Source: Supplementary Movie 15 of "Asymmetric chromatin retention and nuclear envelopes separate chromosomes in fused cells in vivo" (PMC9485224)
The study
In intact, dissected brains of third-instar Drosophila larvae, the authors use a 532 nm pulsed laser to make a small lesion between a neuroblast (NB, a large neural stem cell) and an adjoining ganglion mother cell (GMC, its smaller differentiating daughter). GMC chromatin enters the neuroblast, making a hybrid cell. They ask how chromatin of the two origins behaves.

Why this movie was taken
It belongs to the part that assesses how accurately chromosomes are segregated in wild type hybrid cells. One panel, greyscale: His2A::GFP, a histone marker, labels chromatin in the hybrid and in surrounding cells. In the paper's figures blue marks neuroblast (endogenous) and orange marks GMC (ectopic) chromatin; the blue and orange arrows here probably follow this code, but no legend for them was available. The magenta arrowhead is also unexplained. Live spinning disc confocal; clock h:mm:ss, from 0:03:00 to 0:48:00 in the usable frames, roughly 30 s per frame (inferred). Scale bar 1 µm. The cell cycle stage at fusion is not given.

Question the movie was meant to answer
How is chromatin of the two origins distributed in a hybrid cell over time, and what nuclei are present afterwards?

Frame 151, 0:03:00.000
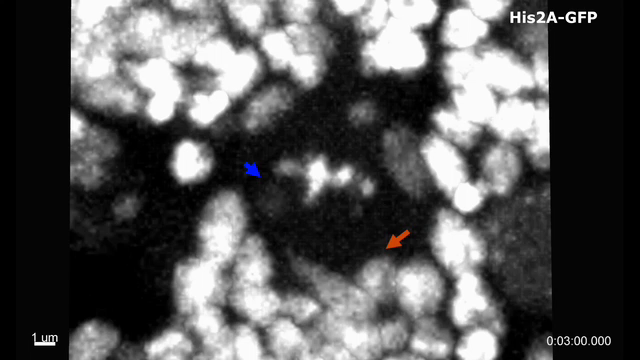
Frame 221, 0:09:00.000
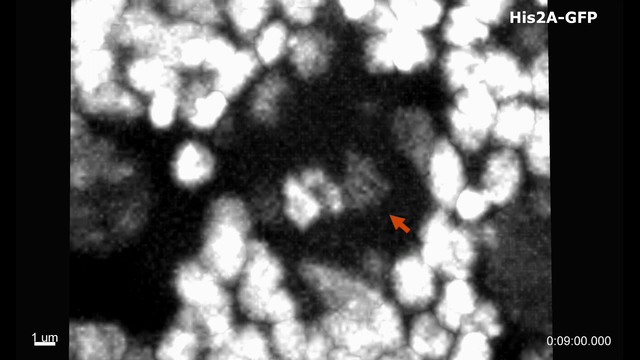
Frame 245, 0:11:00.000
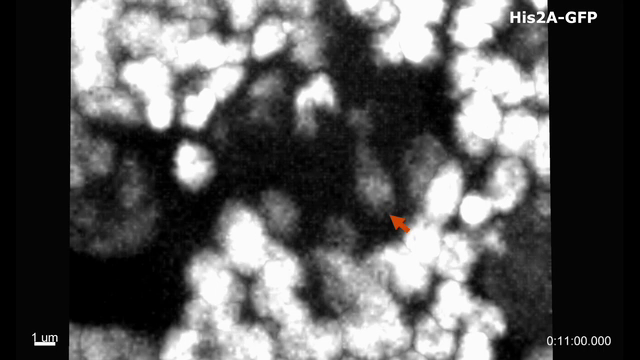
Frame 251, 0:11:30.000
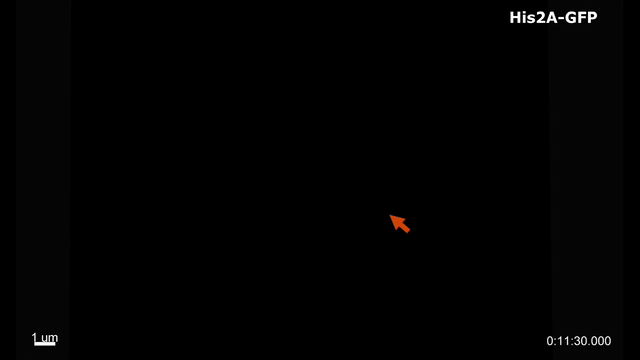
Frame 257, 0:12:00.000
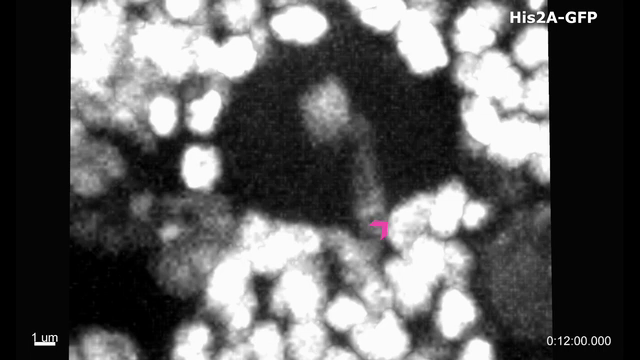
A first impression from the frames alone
Anaphase starts within minutes of contact while the GMC chromatin is still diffuse and unaligned. Seen: the GMC chromatin reaches the end of the plate at about 6:30-7:00. The neuroblast chromosomes open at 9:00-9:30 and are apart by 10:30, while the GMC mass stays diffuse and does not split into two matching sets. Established: one unattached, checkpoint-competent kinetochore can delay anaphase. Inference: the GMC genome may have been checkpoint-silent (no assembled kinetochores, or an envelope still closed), or it arrived after the checkpoint was already satisfied. This would let one cytoplasm divide one genome and ignore the other.

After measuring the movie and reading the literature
Stem cell divides before the intruding chromosomes separate
In one fused fly neural stem cell, the stem cell's chromosomes part while the dim daughter-cell chromosomes have not clearly done so, but a second movie that very probably shows the same cell has those chromosomes lining up with a spindle of their own first, a behaviour the paper already reports.

Whether the GMC genome signalled to the checkpoint is untested in this movie: no kinetochore or checkpoint marker was imaged, there is no z-stack, and everything measured comes from one cell.

A laser-fused neuroblast carries two genomes: its own and that of a small daughter cell, the GMC. The first reader saw the neuroblast's chromosomes part soon after GMC chromatin touched them, while the GMC chromatin stayed diffuse and unaligned, and proposed that it might be invisible to the checkpoint.

The timing is real. The dim GMC mass touches the plate at 6:30-7:00; the plate is intact at 8:30, open at 9:00 and in two sets by 10:00. The mass shows no clean split by 11:00. 'Unaligned' is not right: its centroid climbs from row 244 at 5:00 to 190 at 8:30, level with the plate at 192-196, although plate halo in the mask exaggerates this. 'Does not split' cannot be settled: a faint upper lobe strengthens by 11:00, and the view changes after a black frame at 11:30.

Movie 4 matches Movie 15 at a fixed position and frame offset, correlation up to 0.81 against 0.48 for another hybrid; I infer the same cell. Its microtubule channel shows fibres forming at the GMC chromatin about two minutes before anaphase, strong above it but weak below. Fig. 2b presents what appears to be this cell as a dual-spindle hybrid. This makes a complete lack of kinetochores unlikely but does not prove attachment.

The schedule is ordinary: about four minutes from plate to anaphase by eye, against 2.63 min (SD 1.84) in unfused cells and 4.14 min (SD 2.23) in interphase-fusion hybrids. GMC chromatin also entered minutes before contact.

The paper already reports the phenomenon: ectopic chromatin separates with or after, never before, neuroblast chromatin; Mad2 leaves both foci before elongation in 7 of 7 hybrids; a start-anaphase override is discussed.

Repetition is weak. The one other testable hybrid, Movie 3, leaves a faint midzone thread, but the authors probably class that cell as simultaneous. One unfused control shows no lagging mass.

I conclude that this is a published behaviour. What stays open is whether late-attaching GMC kinetochores were overridden, which needs Mad2 with a centromere marker.

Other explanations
1) NB anaphase already committed, or its start-anaphase signal overrode residual unattached GMC kinetochores. For: only about 1.5-2 min between GMC fibres appearing and anaphase; weak lower half-spindle; offered by the authors. Against: Mad2 cleared from both foci in 7 of 7 imaged hybrids, other cells. About 0.4 as a contributor (compatible with the main explanation); untestable here.
2) GMC genome checkpoint-silent because no kinetochores assembled. For: poorly condensed, dim. Against: it congresses and acquires fibres; in another hybrid GMC Mad2 outlasts NB Mad2 (Suppl. Fig. 4d). About 0.1; not excluded without a marker.
3) GMC envelope still closed, hiding kinetochores. For: in Movie 14 a GMC lamin rim persists at 11:40-12:30 while the NB rim is fragmented. Against: different cell; here the mass reshapes and moves with fibres. About 0.1.
4) GMC chromatin did separate, out of plane. For: faint upper peak, changed view at 11:30. About 0.25 for partial separation; cannot be excluded.
5) Unreplicated (G1/S) GMC genome with no sisters to part. For: authors accept some GMCs were unreplicated; 37% of contacting GMCs are G1-S. No replication marker here. About 0.3, compatible with the main explanation.

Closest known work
Nearest paper opened: PMC9485224 (the source). Same system and phenomenon, with counts and a Mad2 assay. Left as new: nothing beyond linking Movies 4 and 15, and the untested checkpoint state of this one cell. Its refs 8 and 9 are cited there for the wait-anaphase and start-anaphase signals in fused cultured cells; a referee names Rieder (1998) and calls the result strikingly identical. I did not find or read those papers. PMC4169584 (abstract only, not opened): targeting MAD1 to kinetochores in metaphase reactivates the checkpoint; different system. PMC6602339 (abstract only, not opened): checkpoint effectors confined to the nucleus in binucleate yeast zygotes; closed mitosis.

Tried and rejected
Time from contact as time from fusion: rejected, since Movie 4 shows the GMC mass inside the cell outline minutes earlier (about 19:00-21:30 there, about 2:00-4:30 here). Automatic GMC segmentation at 9:00-9:30 failed because the background box fell on the opening chromosomes; the column profile was used instead. Following the GMC mass past 11:30: rejected, view changes. Matching Movie 4 to frames after 12:00: correlations 0.53-0.62, not used. Counting Movie 3 as a clean repeat: withdrawn, because the authors appear to class that cell as simultaneous.

